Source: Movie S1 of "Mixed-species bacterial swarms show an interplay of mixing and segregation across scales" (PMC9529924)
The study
The authors mix two swarming bacteria, Bacillus subtilis and Pseudomonas aeruginosa, inoculate a drop of the mixture on soft (0.5%) LB agar, and study how the two species move and are distributed, from single cells up to the whole colony.

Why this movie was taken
It is the basic microscopic view of the mixed swarm, with both species wild-type, in a part of the colony where both are present. Red: B. subtilis (mKate). Green: P. aeruginosa (GFP). Cells are rod-shaped; B. subtilis cells are the longer. The two channels were filmed simultaneously with a 63x lens and an image splitter, then processed and merged into one panel; yellow is probably channel overlap. Plates were grown at 30 °C until the colony was 4 cm wide. Frame size 100 µm (the unit is garbled in the source). Described as real time; the camera is stated to run at 50 frames per second. No clock is printed, and many frames appear to be duplicates. The mixing ratio is not stated.

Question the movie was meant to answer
How are the cells of the two species arranged relative to each other, and how does each species move?

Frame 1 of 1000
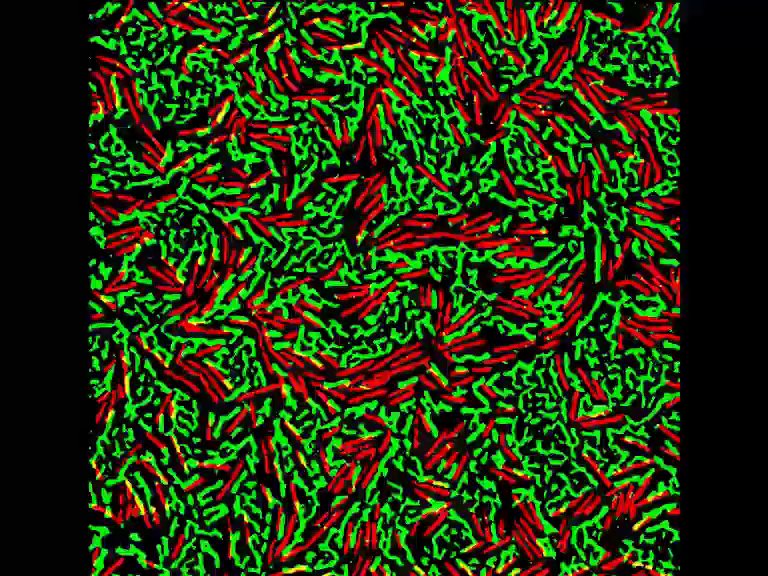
Two swarming species share a crowded fluid film on soft agar, intermixed across the field but locally sorted into small single-species groups. In other work, B. subtilis swims with many flagella spread over its body and P. aeruginosa with flagella at the pole; each secretes surfactant (surfactin and rhamnolipids, respectively) that helps the film spread. In dense swarms, rods push on and drag fluid past their neighbours, so cells align and move together in short-lived jets and whirls, and longer rods generally align more strongly. The experiment asks whether two species differing in length and propulsion share one flow or separate and move differently.

Here the mKate-labelled B. subtilis lie side by side in rafts of a few to a dozen or so parallel cells, some joined into curved streams tens of micrometres long, while other cells sit singly among P. aeruginosa. The shorter GFP-labelled P. aeruginosa fill the spaces between rafts in patches with less consistent orientation, though some line up along B. subtilis. Their branched outlines are probably touching cells merged by processing, so their disorder may be overstated. The sorting probably reflects better packing among like-length rods, but differences in motility or adhesion could also produce it. A single frame cannot show speed or direction.

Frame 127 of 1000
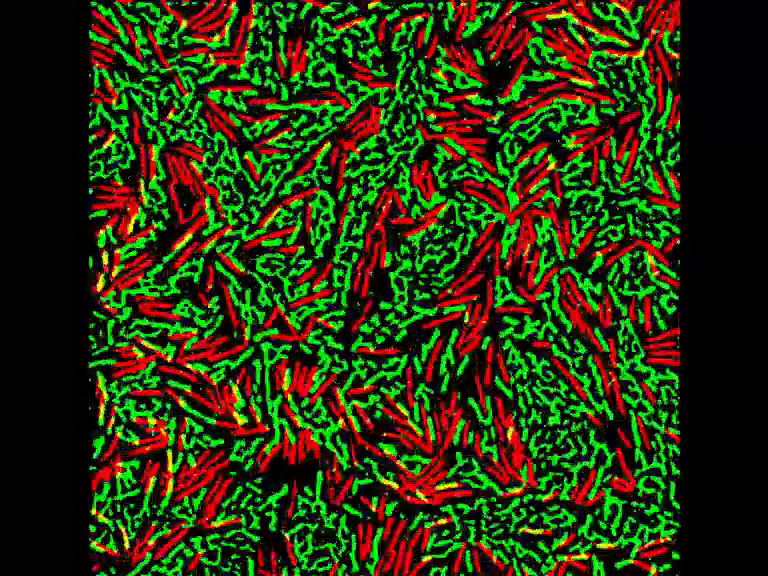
The mixed swarm is continually remaking its rafts while staying sorted on a small scale. The long curved B. subtilis stream has broken up; in its place are short rafts lying at new angles, some splayed into fans or meeting in sharp Vs, as expected where streams diverge or collide. The P. aeruginosa patches between them have been redrawn too, so both species are being moved, by their own swimming, by neighbours' flow, or both.

At the stated frame rate this takes about 2.5 seconds, far too fast for growth or division. Such turnover argues against clonal clusters or lasting adhesion, weakening the adhesion explanation I raised earlier, and favours brief alignment of like-length rods that collisions and flow then disrupt. Neither species visibly gains ground, and raft sizes stay similar, suggesting a dynamic steady state.

The species do not move alike. Over about 0.04 seconds, trackable B. subtilis groups shift about 1.3 µm and P. aeruginosa groups about 0.4 µm, nominally 30 and 10 µm/s. These are speeds of small groups moving together, not of single cells; P. aeruginosa may swim fast but in less coordinated directions.

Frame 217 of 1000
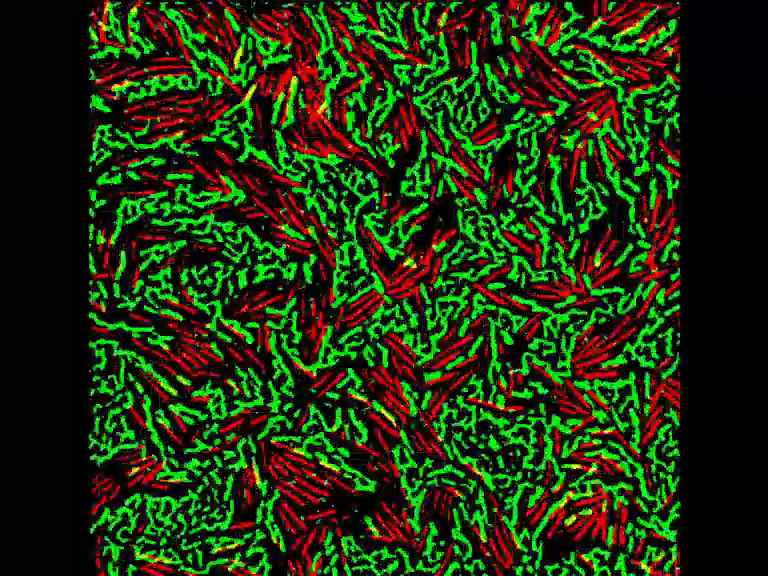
The swarm keeps the same loose sorting while reshuffling its alignment, but one B. subtilis fan stays put. Over this 1.8-second interval most rafts form, bend, splay and dissolve, many becoming unrecognisable within about 0.3 seconds. The fan forms early on, its rods splayed from a common point, and holds its place and pattern until the end while neighbouring rafts and P. aeruginosa stream past. Its rods are probably held to a local feature of the agar or to one another.

Elsewhere, B. subtilis arc around P. aeruginosa that are roughly arranged along the same curve, and both turn clockwise as viewed. B. subtilis circulate at roughly 25 µm/s and P. aeruginosa at about 6–9 µm/s (nominal), so one whirl carries both species without moving them equally.

Meanwhile, a P. aeruginosa-rich region in another part of the field stays recognisable for most of the interval as its outline and neighbouring rafts change. Local composition may therefore outlast alignment, probably because shared flow carries neighbours together before mixing them. Cell-poor gaps open and refill too, probably as streams diverge and converge.

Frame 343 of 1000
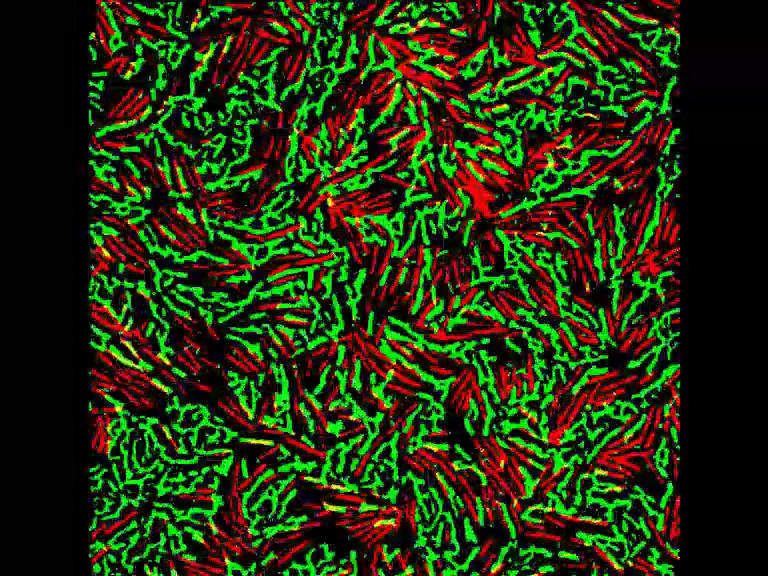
The swarm now mixes the species more intimately in places, with P. aeruginosa sharing B. subtilis alignment instead of only filling gaps. On one side of the field, P. aeruginosa lie in near-parallel lines interleaved with B. subtilis, so my earlier picture of them as less ordered holds only locally. Shared flow or steric contact with the longer rods could align them; still frames cannot separate these.

The stationary B. subtilis fan breaks up within the first 0.2 seconds or so, leaving a small cell-poor gap, so its rods were held only for a time. Elsewhere, B. subtilis rafts repeatedly converge into compact fans whose cells are too crowded to resolve. These foci appear in different places and are lost or remodelled within about 0.4 seconds, probably as streams collide, briefly jam or overlap in depth, then disperse; merging during processing may exaggerate their density.

A P. aeruginosa-rich area near one corner resembles one there 2.5 seconds ago, but B. subtilis rafts occupied much of it in between. Local composition is therefore also transient, even if it sometimes outlasts alignment. Neither species takes over, consistent with a dynamic steady state.

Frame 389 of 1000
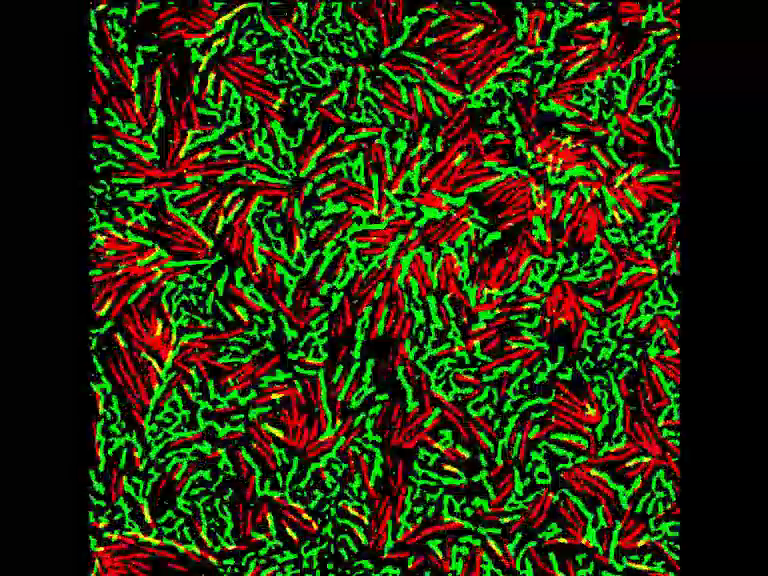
The swarm keeps jamming and releasing B. subtilis rafts, and the jams recur in the same part of the field. Over about 0.9 seconds, compact B. subtilis foci there appear, shift or dissolve within roughly 0.15–0.3 seconds; by the end several sit close together, and others have formed on the opposite side. Some lie directly beside cell-poor gaps. Converging streams could pack cells on one side and leave thin fluid on the other, or rods may be tilting or stacking in depth; a single imaging plane cannot separate these.

P. aeruginosa still participates: many cells lie along the rays of B. subtilis fans, which supports shared alignment. Elsewhere, a P. aeruginosa-rich patch lasts about half the interval while nearby rafts turn over, then B. subtilis rafts enter its area. This again suggests that neighbourhood composition changes more slowly than orientation. Neither species expands overall. B. subtilis groups still shift about twice as far per moment as P. aeruginosa groups.

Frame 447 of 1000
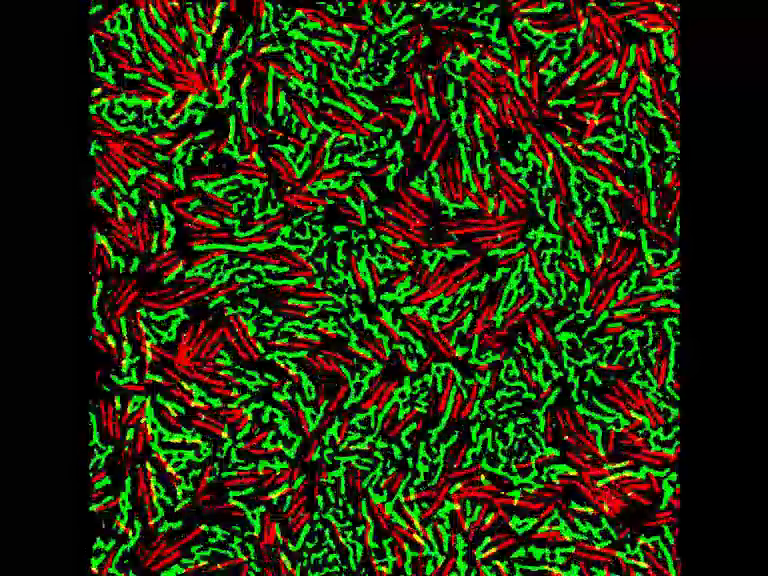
The swarm runs through another cycle of B. subtilis crowding and release, this time clear enough to suggest an order. Over about 1.2 seconds, many earlier compact foci disperse. B. subtilis then point inward around a common centre, a dense raft appears nearby about 0.2 seconds later, and by the end short rafts at different angles lie there with P. aeruginosa and cell-poor gaps between them. Streams probably converge, pack briefly and are pushed apart, though the cells cannot be followed from one stage to the next.

Two kinds of longer-lived crowding can be told apart. In the part of the field where jams recurred, one B. subtilis focus keeps its place for about 0.9 seconds while its rods turn over, as at a meeting point of streams. On the opposite side, a compact B. subtilis fan forms about 0.4 seconds before the end and stays, at the spot that held a stationary fan around 2.6–4.4 seconds. That recurrence points to a fixed feature of the agar or film there.

Partway through, both species briefly lie along the same broad arc, again suggesting shared flow. P. aeruginosa-rich patches remain beside the changing rafts, and neither species gains ground overall.

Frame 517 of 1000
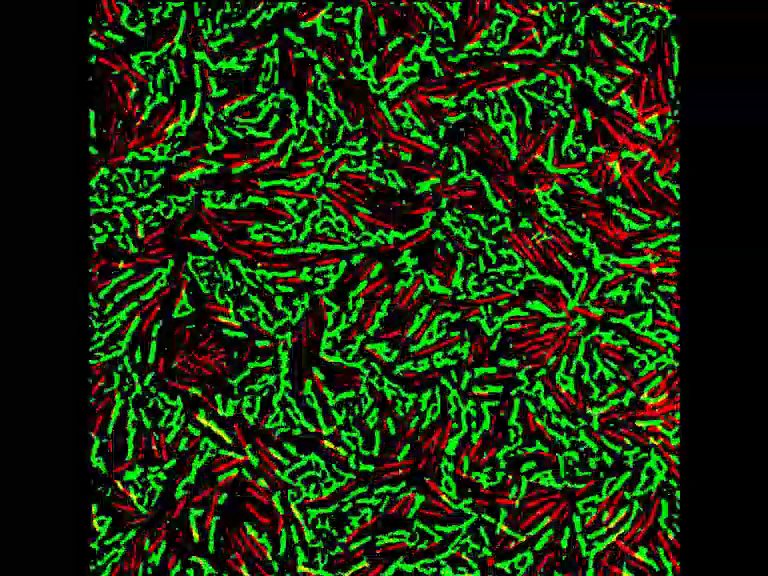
The swarm flows around a B. subtilis fan that stays in place, its rods splayed from a common centre. Over about 1.2 seconds the fan thins and its rays change slowly, keeping much of their pattern over 0.2–0.4 seconds, while neighbouring rafts are replaced repeatedly. A small whirl of both species beside it is gone within roughly 0.2 seconds. Rods that stay put amid neighbours moving tens of micrometres per second are probably stuck to one another or to the agar, or tilted in depth; because an earlier fan held the same spot, an agar defect is a good candidate.

By the end the fan is faint but its splayed rods can still be made out. B. subtilis signal has dimmed across the whole field at once, probably through focus or processing, so the fading shows neither dispersal nor species loss.

Elsewhere, within about 0.25 seconds, both species form a star around one centre, with B. subtilis concentrated on one side and P. aeruginosa on the other, showing that radial order is not exclusive to B. subtilis.

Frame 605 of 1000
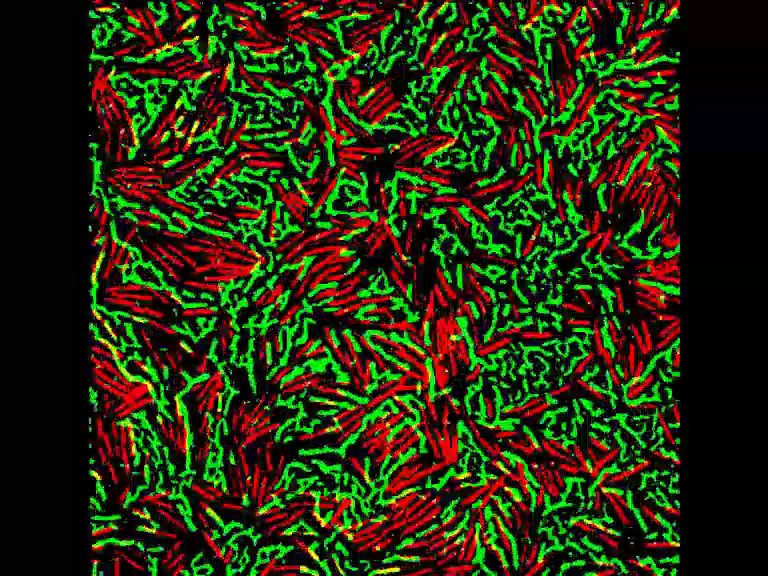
The swarm replaces a P. aeruginosa-rich area with a mixed one dominated by B. subtilis rafts within about 1.8 seconds, so transport rather than growth must have changed its composition. B. subtilis first gather into a compact star with P. aeruginosa along one side. About 0.3 seconds later splayed rafts lie there instead, then both species curve around a P. aeruginosa-rich core, as expected of a shared whirl; around this time the two species turn in the same sense at about three-quarters of the places measured. By the end that ring has given way to near-parallel streams of both species, running toward dense B. subtilis rafts at a steep angle. Colliding streams probably shear into a whirl that soon breaks up.

The long-lived B. subtilis fan remains for roughly the first 0.4 seconds, making about 2 seconds in all, then loosens and is gone from its site, with P. aeruginosa moving in. It stays absent after B. subtilis signal recovers across the field, so its rods probably dispersed or were carried off; they were held for a time, not anchored permanently. The earlier two-species star has also dissolved. The brighter B. subtilis signal is probably a focus or processing effect, so it does not show population gain.

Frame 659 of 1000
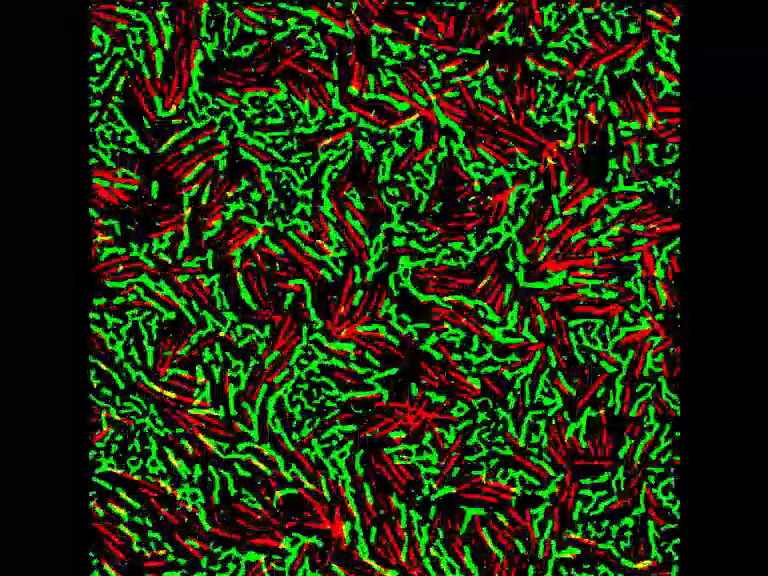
The swarm breaks up the dense B. subtilis rafts it had just been colliding with, and within about 1.1 seconds P. aeruginosa dominate the area beside them. B. subtilis crowd into new foci nearby, each remodelled within about 0.2 seconds, while a P. aeruginosa-rich neighbourhood remains recognisable for much of the interval despite constant changes in outline and orientation. This again suggests that composition outlasts alignment.

By the end, P. aeruginosa form a curved stream tens of micrometres long around a disordered core of their own kind, with B. subtilis along part of its outer side. P. aeruginosa can therefore make up much of a flow boundary themselves, probably by aligning in shear, though they could be following the longer rods.

Beside this arc, B. subtilis rods appear to cross in a star, which supports overlap in depth and suggests that the film is locally more than one cell thick. B. subtilis signal is thinner again, probably from focus or processing, so it does not show cell loss.

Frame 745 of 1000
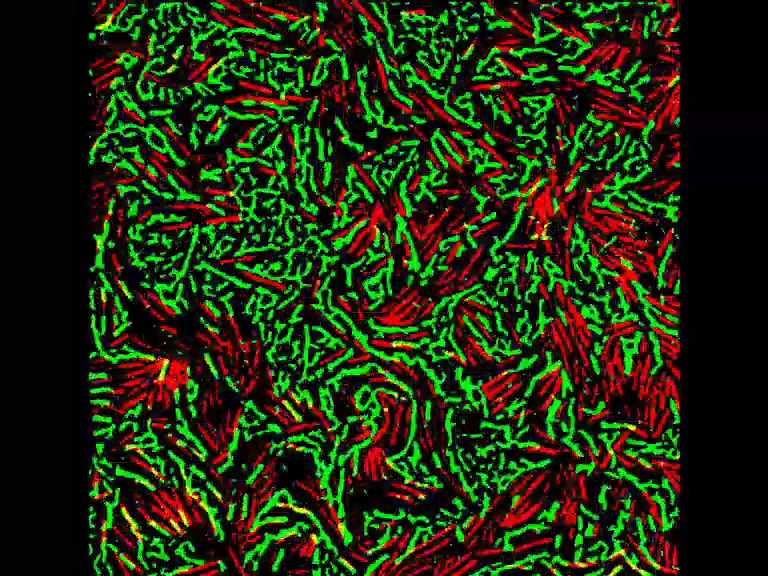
The swarm temporarily separates its species on a larger scale, within about 1.7 seconds and therefore by transport, not growth. The P. aeruginosa arc and neighbouring B. subtilis star are gone within about 0.3 seconds. B. subtilis rafts then cross the neighbouring area for roughly 0.6 seconds before P. aeruginosa come to dominate it. That P. aeruginosa-rich area, eventually 30–40 µm wide, lasts at least the final 0.6 seconds while its cells keep rearranging, again suggesting that composition outlasts alignment. Dense B. subtilis rafts are concentrated on the opposite side, so my early picture of sorting only in small groups was too narrow. The large-scale separation peaks about 0.4 seconds before the end and is already easing.

Below this area, P. aeruginosa arcs appear and, by the end, both species form a hooked swirl: P. aeruginosa curl at its core, B. subtilis bend around one side, and more P. aeruginosa line the outside. Neither species circulates measurably around the core, so the hook may be bent streams instead of a turning whirl.

Partway through, a dense B. subtilis focus holds one position for about half a second while rods pass through it. By the end a new B. subtilis fan has formed within about 3 µm of the spot where fans twice stayed before.

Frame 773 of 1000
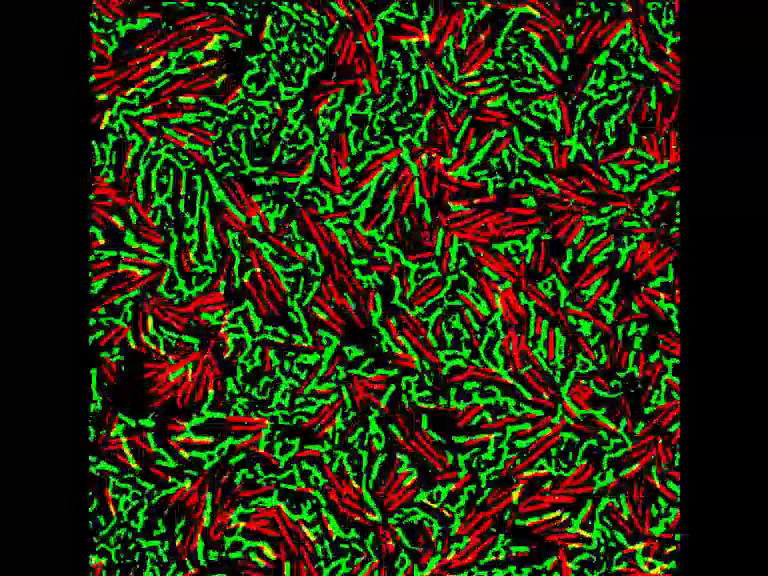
The swarm undoes its larger-scale separation within about 0.6 seconds, so the earlier P. aeruginosa-rich area was another transient of transport. Its hooked swirl is lost within roughly 0.2 seconds, and by the end B. subtilis rafts cut obliquely through the former P. aeruginosa area. On the opposite side, the dense B. subtilis rafts loosen. P. aeruginosa briefly radiate from a common centre there, then both species lie in interleaved, near-parallel files, before streams of both meet at a new star. Probably the same flows that gather one species soon stretch and fold it into the other.

Two structures outlast this turnover. A B. subtilis fan stays in nearly the same place throughout, changing its rays slowly beside a persistent cell-poor gap. Because it sits within a few micrometres of the spot that held two earlier fans, local trapping or rods stuck at a surface feature is the likelier explanation, though tilting is still possible. A compact, disordered P. aeruginosa patch also persists throughout while a broad, aligned B. subtilis raft forms alongside, showing that neighbours need not share alignment.

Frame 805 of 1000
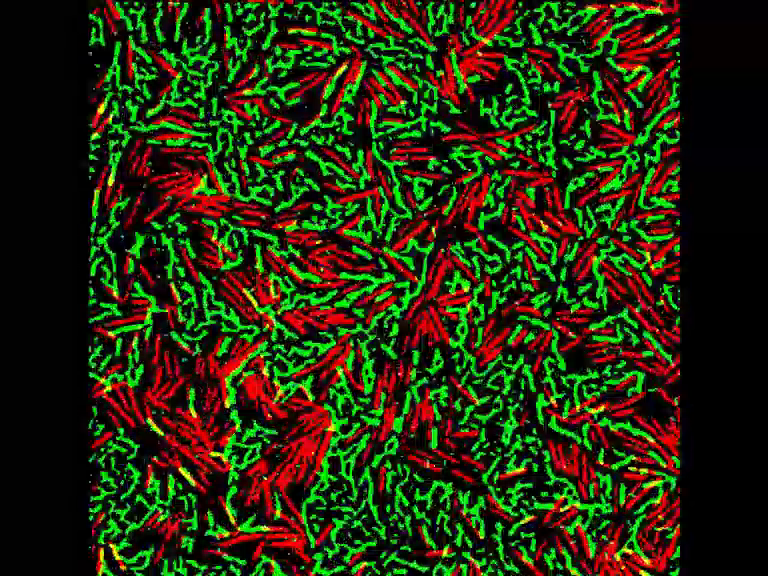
The swarm dissolves the B. subtilis fan that had persisted beside the cell-poor gap, then crowds B. subtilis into larger rafts nearby, all within about 0.6 seconds. The one-sided fan first opens into a star with rods on all sides, which gains a denser core by about 0.3 seconds and then loosens. By the end, several compact rafts, some 10–20 µm across, lie around and beyond its site, and rods occupy much of the former gap. Its rods were therefore held only temporarily, but this is the third fan to stay near one spot for a second or more and then leave, so a feature of the agar or film probably captures passing rods there until flow frees them. The B. subtilis signal dips and recovers during this sequence, so its apparent packing may be exaggerated.

P. aeruginosa border the largest raft sharply and remain disordered just outside it, so dense contact does not impose alignment. Yet partway through, above the star, both species converge in a shared V and lie along a broad arc, both soon remodelled. Alignment therefore probably depends on local flow as well as contact.

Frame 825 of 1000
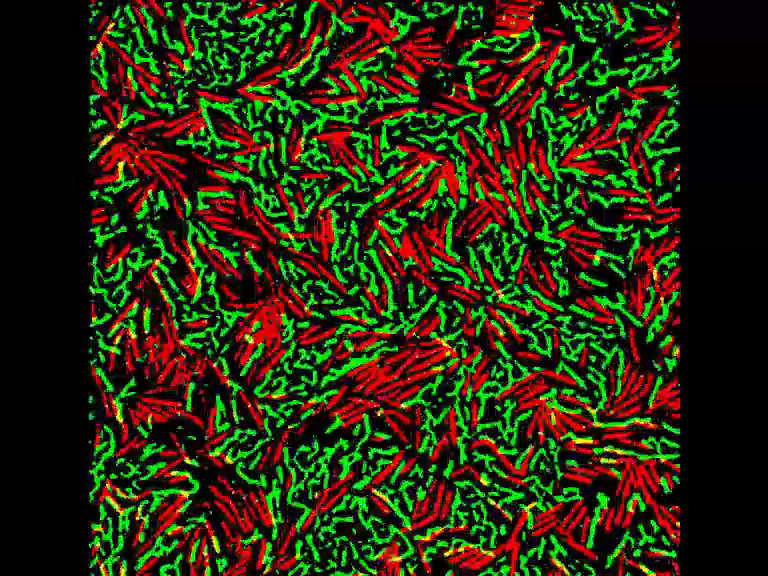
The swarm carries one B. subtilis raft across the film largely intact, giving the clearest evidence so far of directed transport. The largest raft of the previous frame can be followed in small steps: it travels roughly along its rods for 15–20 µm in about 0.4 seconds, turning to a shallower angle and loosening. That is about 40–50 µm/s, approximate because frames may be duplicated. Its rods are probably swimming together, although surrounding flow could also carry them. My earlier view that many rafts become unrecognisable within about 0.3 seconds therefore does not hold for every raft.

P. aeruginosa line up along one flank of the arriving raft, and partway through both species follow the same nested arcs nearby, which supports shared flow. Elsewhere, B. subtilis converge into a star, split into a compact raft and a splayed V, then lie in a broad, near-parallel band interleaved with P. aeruginosa, so colliding streams can resolve into mixed alignment. This raft is faster than typical B. subtilis groups, which move at roughly 30 µm/s here, and several times faster than P. aeruginosa groups, at roughly 13 µm/s.

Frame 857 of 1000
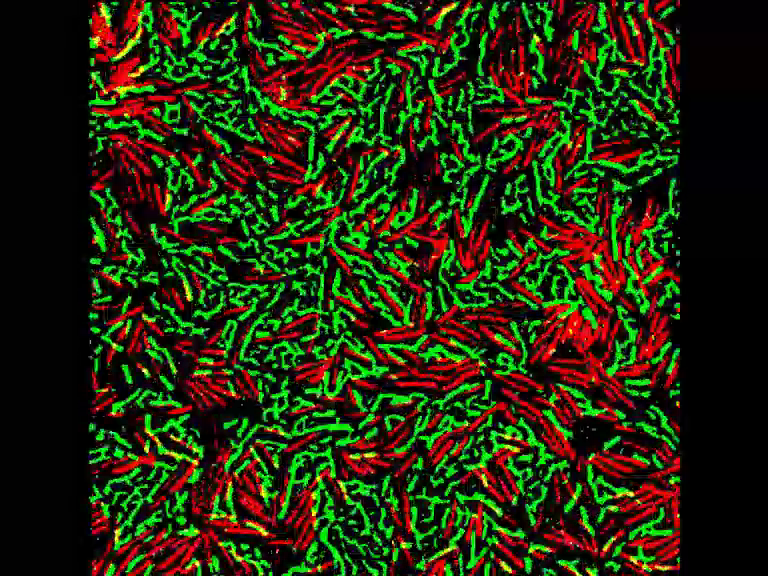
The swarm breaks up the large travelling B. subtilis raft and gathers B. subtilis into new crowded foci ahead of it, all within about 0.6 seconds. The raft advances a little further, then merges with neighbouring rods and can no longer be distinguished after about 0.3 seconds, so coordinated travel also ends at collisions.

Soon afterward, B. subtilis converge from several angles into a compact focus, which appears to shift roughly 10 µm in 0.2 seconds. If it is the same group, jams are carried by the swarm while they form. By the end it lies just below a second focus, with P. aeruginosa wedged between them, some running along the rods. Converging streams could trap both species, though tilting or overlap in depth may exaggerate the packing.

P. aeruginosa meanwhile become prominent in the middle of the field. Beside them, B. subtilis and P. aeruginosa form interleaved bands leading toward the crowded side, again suggesting that sorting and shared flow coexist. B. subtilis groups still move about three times as far per moment as P. aeruginosa groups.

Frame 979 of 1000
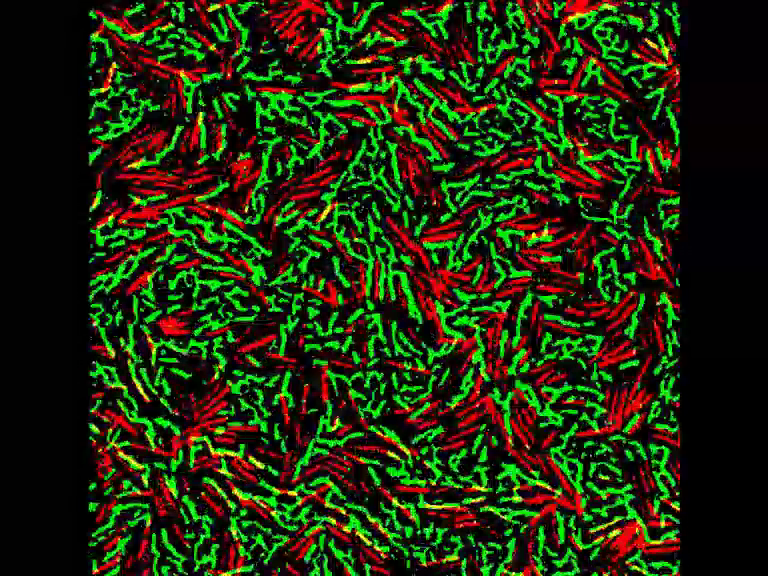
The swarm ends the interval in a broad whirl-like pattern shared by both species, having replaced the crowded B. subtilis foci of about 2.4 seconds ago. Those foci disperse within roughly 0.4 seconds. B. subtilis rafts and stars then become prominent over much of the field, partly because their signal brightens everywhere, and rods splay around a cell-poor centre where a compact raft lies about 0.4 seconds later. That raft is gone by the next 0.4 seconds, when P. aeruginosa look dominant, partly because the B. subtilis signal dims everywhere before recovering.

In the last 0.4 seconds, B. subtilis and P. aeruginosa come to lie in nested arcs, about 30 µm across, around a disordered P. aeruginosa-rich core holding a small B. subtilis cluster. Both species drift clockwise around it as viewed, B. subtilis faster and P. aeruginosa only about 4 µm/s, so it is a weak but real whirl; shear at the rim probably aligns both while the core stays jumbled. Below it, both species run in interleaved, wavy files. Species sorting thus persists statistically while its members and places keep changing.

